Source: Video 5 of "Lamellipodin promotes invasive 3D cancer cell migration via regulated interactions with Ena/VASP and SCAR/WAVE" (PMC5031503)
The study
The authors change the level of Lpd in breast cancer cells, by shRNA knockdown or overexpression, and test what it does in membrane protrusion, responses to epidermal growth factor (EGF), invasion and metastasis.

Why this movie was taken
It belongs to the micropipette assay on MTLn3 mammary adenocarcinoma cells. A micropipette filled with EGF is used to make a spatially restricted EGF gradient near a cell; the tapered object at the top of the first frame is the pipette. The paper compares cells expressing a non-targeting control shRNA with cells expressing an Lpd shRNA. The file does not say which this cell is; from the order of the videos it is probably a control cell, but this is unsure. Single panel, greyscale, apparently transmitted light (DIC-like); no fluorescent marker is stated, and the bright white spots are not explained. The printed clock runs from 00:00 to 08:00 (min:s), 161 frames, so about 3 s per frame. No scale bar.

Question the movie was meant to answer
Does the cell edge change when EGF is supplied from one point, and is there any directional relation to the pipette?

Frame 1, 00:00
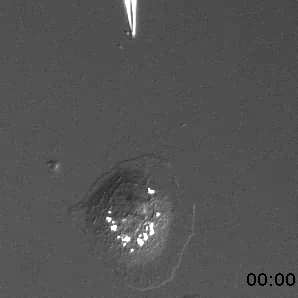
This is a single MTLn3 carcinoma cell, flattened on its substrate with a thin sheet of cytoplasm around a thicker body, and it is about to be offered EGF from one side. From other work, EGF binding to its receptor in these cells activates phospholipase C, PI3K and Rac. Cofilin severing makes new filament ends, and Arp2/3 branches actin against the membrane, driving a lamellipodium within minutes. Lamellipodin sits at that leading edge, where it binds Ena/VASP proteins and the WAVE complex and so links membrane signals to actin assembly. A point source asks whether the cell can confine this response to the side where more receptors are occupied.

At time zero the cell is well spread but has no obvious protrusion aimed at the source. The margin nearest the pipette is a smooth, shallow arc close to the thick body, while the broadest thin lamella lies on the far side, so any existing asymmetry does not favour the pipette. The smooth oval in the granular body is probably the nucleus; the bright granules beside it may be refractile vesicles or lipid droplets. The tip is still nearly a cell length away, and one frame cannot show whether EGF has arrived or whether the edges are moving, so this is the baseline.

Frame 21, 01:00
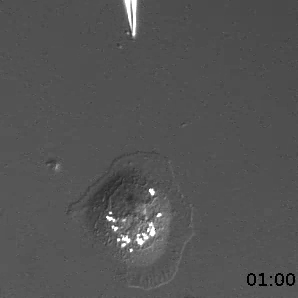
The cell is extending a lamellipodium on the side facing the EGF source, probably by branched actin assembly against that membrane, and it is already doing so when the movie opens. The near margin advances by about 3–4% of the cell's length over the minute at an even pace, with no quiet period and no visible onset. The half of the rim nearer the pointed flank moves fastest. Thin lamella also fills the shallow notch on that flank, between the shoulder and the pointed corner. The nucleus and granules hardly move, so the edge is extending locally without the whole cell being displaced.

The far lamella shows no comparable advance, and the upper end of the sheet on the opposite flank draws in slightly. Fine radial ribs in the far lamella are probably actin bundles or folds, and were likely hidden by compression in the first frame.

The bias fits greater receptor signalling nearest the pipette; other work finds MTLn3 cells changing polarity within 1–3 minutes of EGF (PMC3850953). However, without an onset the movie cannot say whether the pipette started this advance. It may have been in place before recording, or the cell may have been protruding there spontaneously.

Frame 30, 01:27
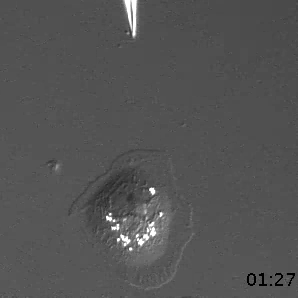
The cell keeps pushing its pipette-facing edge outward at the pace of the first minute, so the extension is sustained rather than a single flicker. The gain is under 2% of the cell's length in 27 seconds, without acceleration although the source is still there. The front also widens: the rim toward the opposite flank, which lagged earlier, now advances as fast as the rest, and the leading edge becomes a flatter arc. That suits a broad, branched actin network pushing many neighbouring stretches of membrane together, rather than separate spikes, though actin itself is not visible here.

The protrusion is not strictly confined to the front. The adjoining pointed flank bows outward by a similar amount between the shoulder and the corner, while the corner itself stays put. The far lamella keeps its outline and ribs. The nucleus and most granules hold position, so the body is not yet following the front.

A response graded from the pipette-facing side onto one flank, with none at the far end, is compatible with locally biased EGF signalling. It does not prove it: the slow, constant pace could still be spontaneous spreading, and this cell's Lpd level is unknown.

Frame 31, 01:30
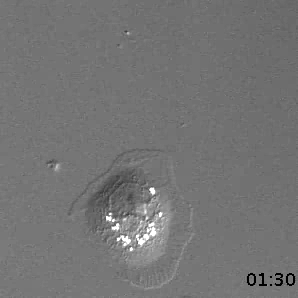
The cell has probably just lost its local EGF source: the pipette is gone from the field between these two frames, while the cell and nearby specks stay in place, so the stage has not shifted. In the other micropipette recording from this study the pipette also vanishes between 01:27 and 01:30, so this is probably a planned withdrawal after a fixed exposure. The cell itself does not measurably change in these 3 seconds. The pipette-facing rim, far lamella, nucleus and granules keep their positions; the clearer nuclear outline and lines behind the front come with the brighter image once the glass is gone.

If delivery has stopped, free EGF should diffuse away and the gradient flatten within seconds to tens of seconds. Receptors already bound can keep signalling for minutes, at the membrane and from endosomes, so the actin network need not stall at once. The coming frames can therefore test whether the front keeps its direction without the source. However, EGF left in the bath cannot be seen, and continued advance could still be spontaneous.

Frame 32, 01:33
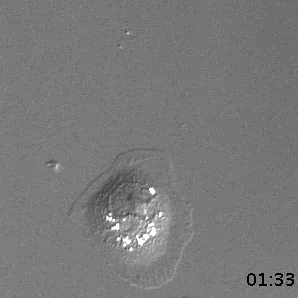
The cell holds its shape over these 3 seconds. The pipette-facing rim keeps its broad arc without measurable advance or retraction, and the far lamella, flank corner, nucleus and granules stay in place. The pipette is still absent, so its disappearance was not a one-frame glitch, though whether EGF delivery has stopped remains unknown.

The lack of immediate collapse says little about lost signalling. At the front's earlier pace, 3 seconds of growth would be too small to see here, and occupied receptors and an assembled actin network would probably outlast such a short gap in supply. It does argue against the pipette having mechanically held or pulled the front outward, since release would probably have let the edge recoil at once.

The faint lines behind the rim and the nuclear outline look different, but this probably reflects focus or compression and cannot be read as ruffling or actin flow.

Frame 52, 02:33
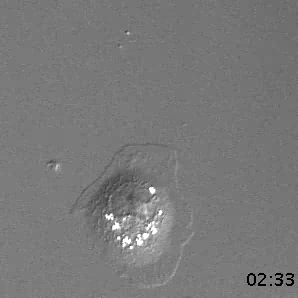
The cell keeps extending its lamellipodium toward where the pipette had been, a full minute after the source left view. The front gains about 4% of the cell's length at the same pace as while the pipette was present, with neither a surge nor a slowdown. The rim flattens and its shoulder toward the opposite flank pushes outward into a squared corner. The thin sheet behind it therefore widens while the nucleus and granules stay put, as expected if actin assembly at the edge drives the extension before the body moves.

Most of the remaining margin does not join in. The pointed flank stops bowing outward and its corner starts to draw in, and the far rim gives up about 1%. The far lamella's radial ribs fade while stationary debris keeps its contrast, so bundles or folds there are probably flattening or disassembling.

Occupied or internalised receptors, or feedback through PI3K and Rac, could maintain this direction. Equally, EGF may still be arriving from a pipette outside the field, or the cell may be extending spontaneously. An unchanged pace shows that the front does not need a source in view; it does not show that the cell remembers the gradient.

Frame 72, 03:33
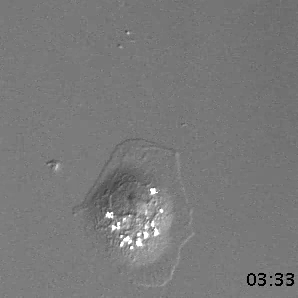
The cell is now redistributing its protrusion rather than pushing the whole front evenly. The half of the pipette-facing rim nearer the pointed flank advances another 4% of the cell's length, its shoulder mainly in the first half of the minute. The other half stops at about 03:00 and falls back by 2–3%, so the flat front becomes a tilted arc. Actin assembly is probably outpacing retraction only on the advancing half. A faint line appears behind the retreating half of the rim, perhaps a ruffle or fold where the sheet failed to stay attached.

Other margins change too. The opposite flank fills in below its shoulder, whereas the lower pointed flank draws in by about 5%, as much as the front advances. Its corner is left as a short narrow tail, probably held by an adhesion under tension. The far lamella also retracts slightly. Extension at the front with withdrawal elsewhere suggests early polarisation, perhaps through myosin contraction or membrane tension, although the nucleus has not followed.

With no visible source, this local shift could reflect fading guidance or ordinary edge dynamics.

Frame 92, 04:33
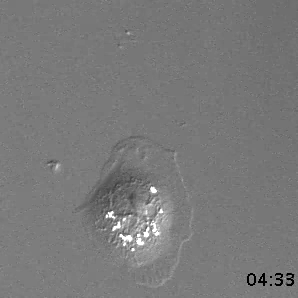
The front is losing speed, so actin assembly there probably no longer outruns retrograde flow and membrane tension by much. The crest gains under 2% of the cell's length, about a third of its earlier pace, and nearly all of that comes before about 04:10. The shoulder on the tail side rounds into a slightly scalloped lobe, gains no more than about 1–2% and slips back a little, while the opposite front corner draws in by about 2%. The lamellipodium therefore ends the minute rounded and tilted toward the tail flank because its other half has withdrawn, rather than through fast new growth. A second line follows the tail-side rim, and separate short ridges appear across the sheet, so some membrane may be folding instead of adding area.

Below the lobe, the tail flank's margin comes to lie almost against the thick body, and the thin strip of lamella between them is nearly lost. The tail tip draws in only slightly, probably held by an adhesion. The opposite flank smooths its angular corner by filling outward, but the far lamella and nucleus barely move.

A slowdown beginning two to three minutes after the pipette left view fits waning receptor signalling, though lamellipodia also pause without any such change.

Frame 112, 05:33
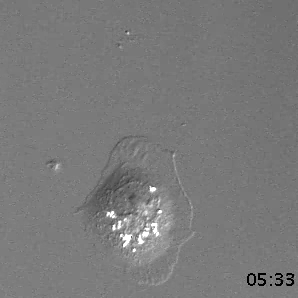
The cell has largely stopped gaining ground at its front. The crest holds within about 1% of the cell's length and the tail-side shoulder creeps forward until about 05:10, then starts to give way, so actin assembly there is probably balanced by retrograde flow, membrane tension or retraction. Ridges sharpen in the sheet behind the rim and run obliquely across it rather than parallel to the edge. At least one has stayed in place for over a minute, whereas ruffles typically sweep inward, so stationary folds or actin bundles in a sheet under tension seem likelier.

Elsewhere the edge remodels modestly. The margin just below the opposite front corner, which had been filling outward, now reverses and draws in. The angle farther down that flank sharpens into a small outward point that persists. This could be a local protrusion, or an adhesion holding its place as membrane beside it retracts. On the tail flank a thin strip of lamella separates the margin from the thick body again, while the tail tip keeps its place.

The body stays put. The stall, four minutes after the pipette left view, fits decaying EGF signalling, but a spontaneous pause is equally possible.

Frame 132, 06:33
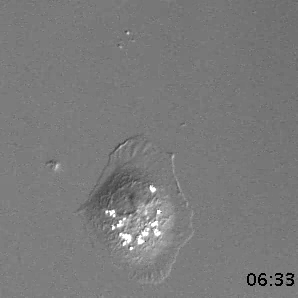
The cell makes no net gain of note at its front for a second minute, and part of that rim now seems to be lifting rather than spreading. The crest stays level within about 1% while the tail-side shoulder gives up about 2% of the cell's length, steadily through the minute. Within about 15 seconds of 05:33 the edge there becomes thicker, and it then grows straighter and more angular. That suits a ruffle: actin probably still assembles there, but where adhesion is weak, retrograde flow folds the membrane back instead of adding area. The oblique ridges behind the rim sharpen further without moving.

The far lamella changes too. Its radial ribs strengthen by about half, and the rim on both sides of the far end begins to draw in by 1–2%. Ribs deepening as the margin shortens suggest a sheet pulled or crumpled inward, perhaps by myosin, between points that still adhere.

The opposite front corner and the flank below it also withdraw. Lower on that flank, membrane just below the small point moves outward while the tip draws back a little, leaving a blunter corner.

The nucleus stays put, so the body is not translocating. Waning EGF signalling remains plausible, but ordinary protrusion–retraction cycling would look the same.

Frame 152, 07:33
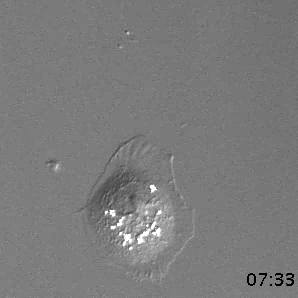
The cell is now withdrawing at its far end more than it moves anywhere else. The far lamella's flanks draw in by about 4% of the cell's length, progressively through the minute, and its lowest margin by less. The rim turns from a smooth arc into a scalloped edge crossed by sharp radial ribs. Those ribs probably mark membrane or actin bundles anchored at spaced adhesions while the sheet between them retracts, although no adhesion is visible.

The front does not recover. Its crest stays level for a third minute, and the tail-side shoulder draws in by only 1–2%. The shoulder's thick, angular rim becomes a thin, nearly straight edge, as expected if the suspected ruffle folded back and flattened without adding area. The ridges behind it persist in place.

The tail becomes a thin thread with a fixed tip, probably still anchored. The opposite flank shows both behaviours: the stretch below the front corner withdraws while the sheet lower down edges outward by about 2%, leaving a step between them.

The nucleus and most granules stay put, so rear withdrawal is not yet body translocation. Rear retraction with a stalled front could be delayed contraction coupled to the earlier protrusion, or simply spontaneous edge turnover.

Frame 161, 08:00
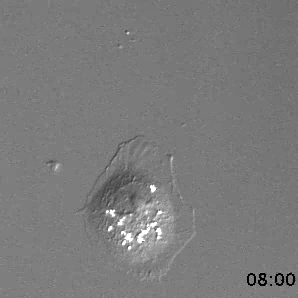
The cell ends the movie with its front stalled and its far lamella still withdrawing, so retraction now outweighs new protrusion overall. The far rim gives up another 1–2% of the cell's length while its ribs stay sharp. The front's crest holds level. On the tail-side shoulder a small kink pushes out by about 2% while the edge just below it draws in by about 1%; the kink may be a new local protrusion or a stretch lifting as a ruffle. The tail tip has not moved, so its attachment probably still holds. On the opposite flank, the lower corner pushes slightly outward and sharpens again.

A few bright granules shift relative to their neighbours while the nucleus stays put, suggesting local organelle movement rather than translocation of the body.

Over eight minutes, the cell extended its edge toward the pipette's side from the opening frames, continued at the same pace for about two minutes after the pipette left view, then slowed, stalled and pulled in its far end without following. That fits a transient, locally biased EGF response, but without a pre-stimulus period, a control or a known Lpd level, neither EGF dependence nor Lpd's role is established here.

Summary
In MTLn3 cells, EGF receptor signalling is known to drive Arp2/3-branched actin against the membrane, with Lamellipodin linking that edge to Ena/VASP and the WAVE complex. None of these molecules is visible here, only the edge they would move.

The pipette-facing edge is already advancing in the opening frames, while the broadest lamella faces away. It moves at about 4% of the starting cell length per minute and keeps that pace until about 03:30, through the loss of the pipette at 01:30. The crest gains about 14% in total, roughly a quarter to a third of it before the pipette leaves. From about 02:30 the tail flank draws in, and from 03:00 the other half of the front falls back, so the front tilts toward the tail side.

The front slows after 03:33 and the crest stays nearly level from about 04:10. The tail-side shoulder gives way from about 05:10, with stationary ridges behind it. The far lamella withdraws slightly at first and faster from about 05:30, losing roughly 6% at its lowest point and more at its sides as its ribs sharpen. The nucleus shifts only about 2%, mostly sideways, so the cell changes shape without migrating toward the pipette.

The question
Partly answered. The edge does change, and its main extension is on the pipette-facing side: compare 00:00 with 01:30 and 03:33, while the far lamella only holds or retreats. The direction is therefore related to the pipette's side, although the front later tilts and stalls (04:33, 08:00).

The movie does not show that EGF caused this. It has no pre-stimulus period, no visible onset and no buffer-filled pipette, and the EGF cannot be seen. The advance does last longer than usual: freely migrating control MTLn3 lamellipodia protrude for about 1.1 minutes on average (PMC3850953), against about four minutes here. That weakens, but does not exclude, spontaneous protrusion that happened to face the pipette. In the study's other micropipette recording, the cell's front gains only about half as much and part of its far margin also extends. Since neither cell's Lpd level is stated, the difference says nothing firm about Lamellipodin.

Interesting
First, the front's pace does not change when the pipette disappears, which happens at the same clock time in the other recording and so is probably planned. Internalised receptors or PI3K–Rac feedback could sustain it, or residual EGF could. Lamellipodin is itself in a complex with the EGF receptor and promotes its uptake (PMC3801443), so its level might alter how long signalling lasts. I am sure of the steady pace, not of the cause. Imaging a dye co-loaded with EGF alongside a Rac sensor, then washing out EGF or blocking its receptor, would separate these.

Second, most of the far lamella's withdrawal comes after the front has stalled. In other cells Rac-driven protrusion raises membrane tension and activates Rho at the opposite side (PMC13279283), and Rho follows Rac at edges that turn to retraction (PMC10724141). Either could produce a late, contractile rear. I am confident of the order and only guessing at the coupling; Rho sensors and myosin inhibition would test it.

Third, the lower corner of the flank opposite the tail stays nearly fixed from 00:00 to 08:00 while membrane around it moves, and the tail tip stays nearly put once its flank has drawn in. Both may be long-lived adhesions. I am fairly sure of their positions, only guessing at adhesion. Paxillin imaging by TIRF would test this.

